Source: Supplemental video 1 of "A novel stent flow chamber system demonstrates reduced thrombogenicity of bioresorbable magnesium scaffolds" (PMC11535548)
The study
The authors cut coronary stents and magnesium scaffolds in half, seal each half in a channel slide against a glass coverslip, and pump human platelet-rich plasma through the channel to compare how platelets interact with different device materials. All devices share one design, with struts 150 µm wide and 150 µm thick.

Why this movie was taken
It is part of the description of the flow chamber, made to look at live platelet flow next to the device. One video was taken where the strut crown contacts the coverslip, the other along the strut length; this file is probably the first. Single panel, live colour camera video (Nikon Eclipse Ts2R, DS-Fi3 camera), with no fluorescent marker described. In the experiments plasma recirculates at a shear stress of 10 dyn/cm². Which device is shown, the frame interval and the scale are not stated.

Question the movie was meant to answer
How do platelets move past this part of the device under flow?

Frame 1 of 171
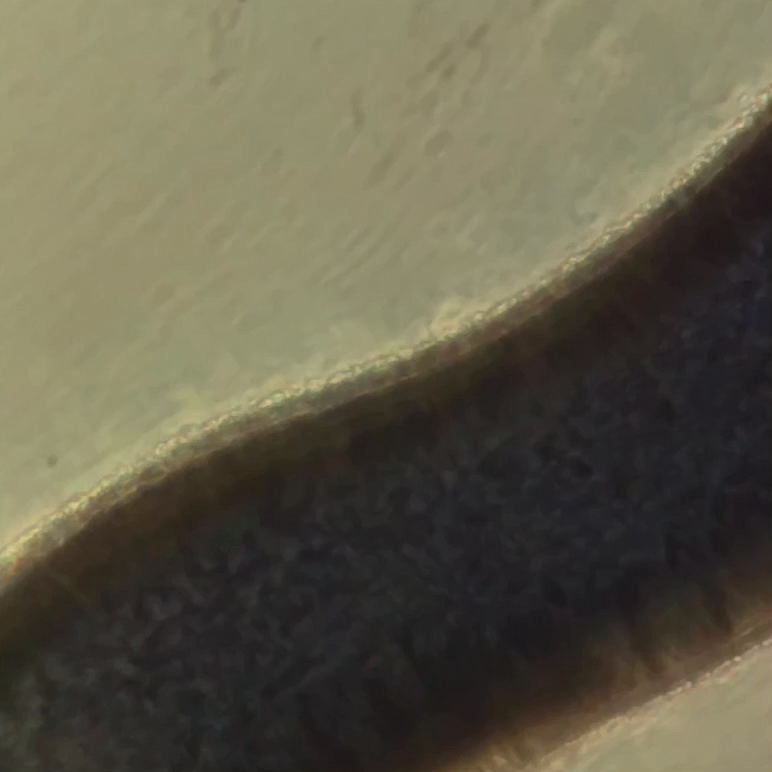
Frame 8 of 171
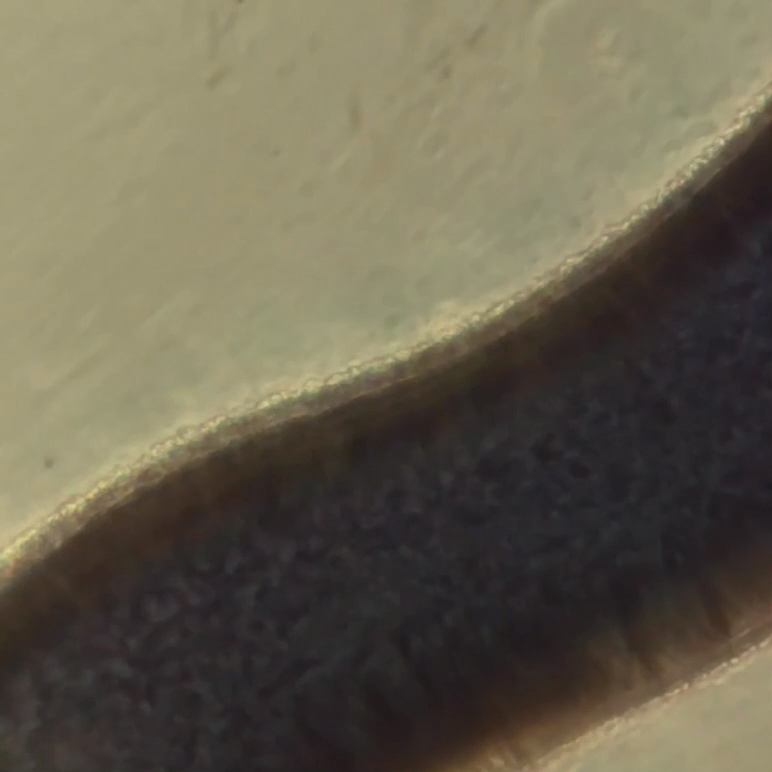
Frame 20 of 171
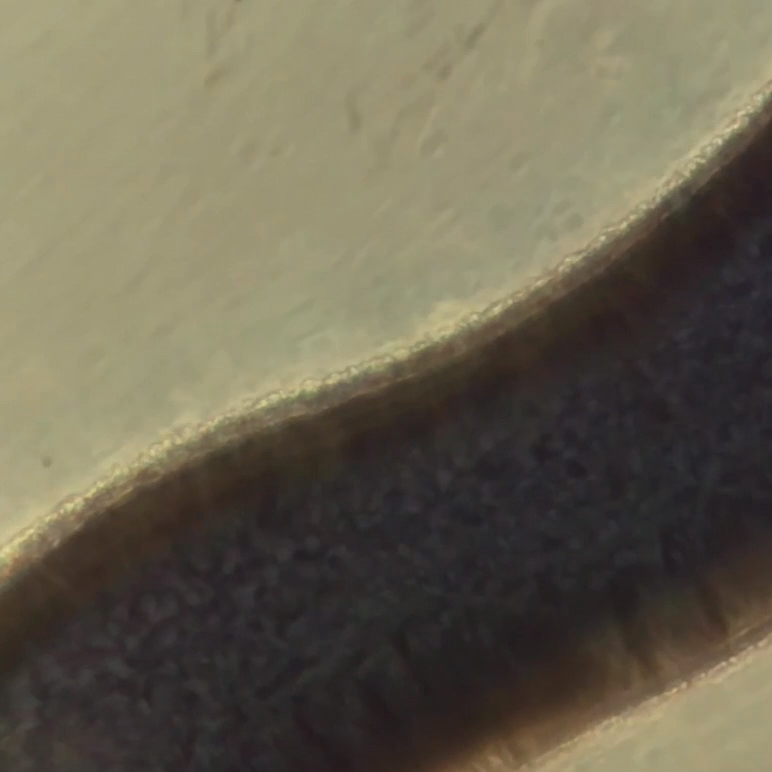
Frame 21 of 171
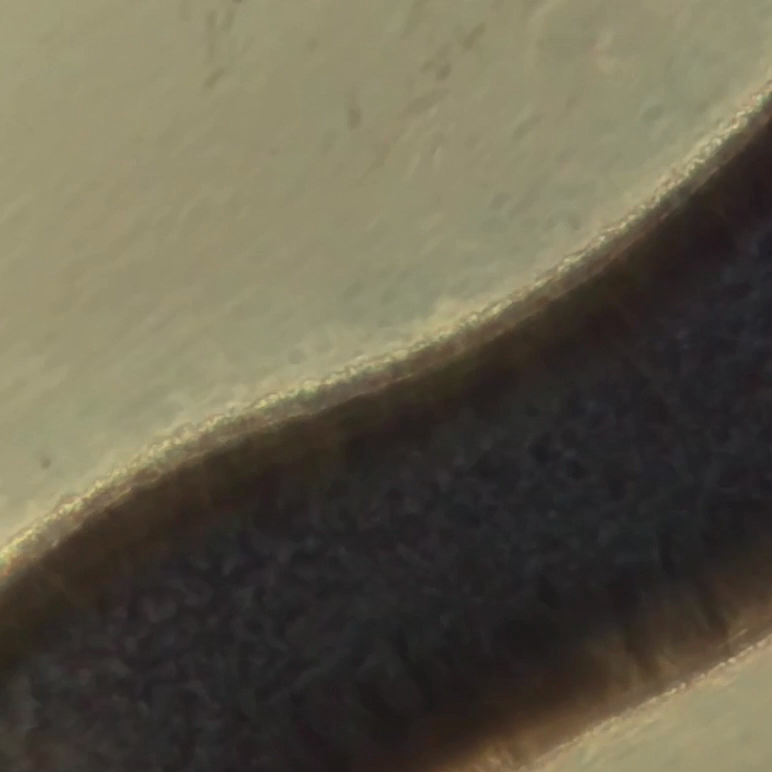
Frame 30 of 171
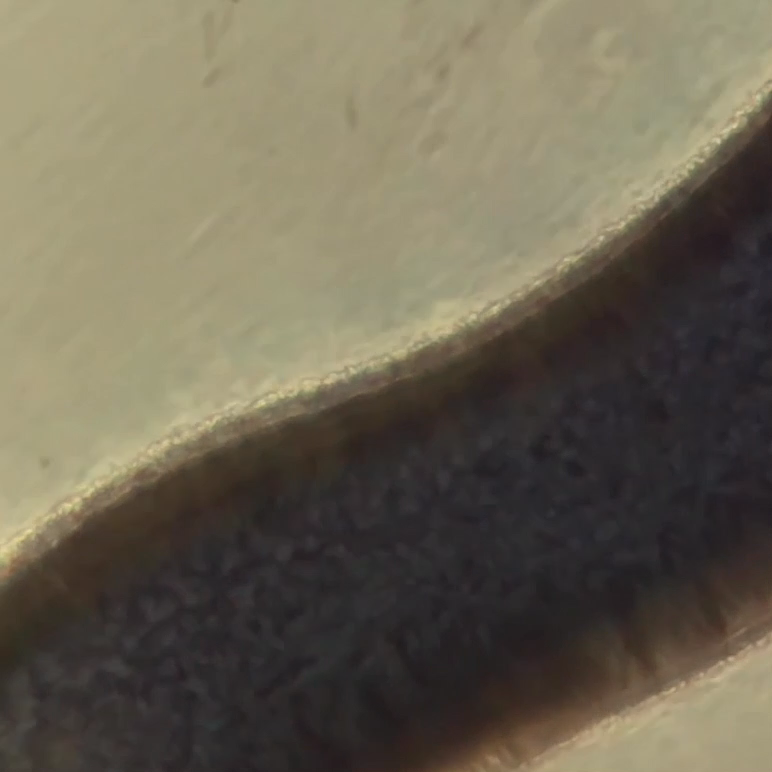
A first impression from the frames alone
Small dark bodies creep along the rim for tens of frames, about a tenth as fast as nearby cells, and one pauses. Successive bodies slide at about 1-3 µm per frame while cells slightly farther out move about 6-9 µm. The notes follow bodies through frames 1-40, 82-101 and 96-119, and one stays nearly still in frames 50-55 before moving on. None stops for good. Rolling on short-lived GPIb or integrin bonds would do this. So would drag in the slowest fluid beside a rough wall, or repeated trapping in surface pits. The pause is the feature smooth drag explains least well.

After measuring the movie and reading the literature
Slow, mostly smooth drift beside a stent strut
Small bodies in plasma drift slowly along the edge of a stent strut without the long stops expected of sticky rolling, and the one that seemed to pause was turning round after creeping a few micrometres against the flow.

The first reader saw small bodies creeping along the inward-curving strut rim, one of them pausing, and offered bond rolling, drag or surface pits.

What cannot be tested here comes first: there are no inert beads, no receptor block, no focus series and no frame rate. The cause therefore stays inferred.

The creep is real. The scene drifts about 20 px, so I registered every frame to the strut (residual under 0.4 px) and straightened the rim. An automatic tracker found 11 moving bodies, all 11 net downstream, and none in frame-shuffled stacks. If the strut is 150 µm wide, nine of the 11 move 1.2-2.3 µm per frame, three to six times slower than material farther out, not ten times. Two are slower.

The reader gave no coordinates for the pause. The best-matching body creeps upstream at 0.75 px per frame in frames 35-60, is nearly still around its turning point, then moves downstream at 0.95 px per frame. None of 3,000 windows elsewhere on the rim gave an equally straight upstream path. This is one body. Two others hint at upstream motion, but their fits include zero.

Of nine tracks tested for stopping, five never slowed to near zero, three did so only at their start, and the turning body did so repeatedly. Artificial five-frame stops were recovered in 63 of 64 tracks, but three-frame stops in only 17 of 64. Long stops are thus unlikely in the five; brief ones are not excluded.

I favour transport in slow fluid beside the strut (about 65%), with local reversal at about 45%. Smooth acceleration, the upstream leg and changes of sharpness with speed fit this. Against it, bodies at nearly the same projected place moved at very different speeds, and one nearer the wall outpaced one farther out. Unmeasured height could explain that; so could brief contact. Bond rolling, published as stop/start motion, stays at about 15%. Optical parallax could mimic the upstream leg.

In the other movie, bodies slow on curved paths where streams meet at the crown; I did not count them or test reversal there. That file shows the crown and this one a strut segment, so the two may be swapped relative to their captions.

Both figures, the text supplement and the passages read describe disturbed flow at the crown and fixed "rolling" platelets, but no live tracks. Recirculation beside strut-like ridges is already published (PMC5157135). What is left is one body seen turning beside a real strut.

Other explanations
1. Rolling or brief contact through GPIb or integrin bonds (about 15%). For: slow wall-adjacent motion in PRP; slow starts in 3 of 9 tracks; speed differs between bodies at one place. Against: stop/start motion is the published signature (PMC5527092), stops of 5 frames or more would have been seen, and B moves upstream. Stops of 3 frames or fewer are not excluded.
2. One-way wall drag without reversal (included in the 65% above, about 20 points). For: 11 of 11 tracks net downstream. Against: B's upstream leg.
3. Optical parallax as the cause of B's upstream leg (about 15%). For: B darkens during that leg, and the strut partly blocks the light. Against: needs about 20 px (7.5 µm) of sideways shift; B's width stayed 11-13 px. Illumination angle unknown.
4. Repeated trapping in surface pits (about 5%). Against: no repeated stops in eight of nine tracks. B is the exception and turns rather than stops.
5. Stage or strut drift: excluded by registration.

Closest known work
Nearest: PMC5157135 (opened, passages). 100 µm ridges in a flow chamber and stented vessels have low shear and recirculation beside ridges, with bead accumulation; in its 3D stent model bidirectional zones are restricted to struts perpendicular to flow. Same: slow or reversed flow beside a strut-like step. Differs, and left as new: individual bodies in human plasma followed along a real strut side, one of them turning.
PMC8793281 (opened, passages): simulated recirculation between struts, varying with angle; outcome is endothelial cell density.
PMC7895599 (opened, one passage): simulated platelets near struts; flow toward the wall downstream.
PMC5527092 (opened, passages): stop/start GPIb translocation on VWF, 2.3-4.5 µm/s; speeds cannot be compared without a frame rate.
PMC4788635 (opened, passages): translocation on VWF A1 on plastics and glass, with a GPIb-blocking antibody.

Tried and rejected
Unregistered kymographs wobbled with drift. The first registration, fooled by broad intensity structure, gave at most 0.45 px where feature-based registration gave about 20 px. Band correlation at low offsets, and at right-side offsets 30-40, is dominated by static texture. A slanted-line filter showed more downstream than upstream energy at the right rim, with upstream signal at +0.6 to +1 px/frame at offsets 12-24; left offset 16 was contaminated by static texture. Three of nine far windows locked on static features. The random-window test did not pick out C1 or E as upstream.

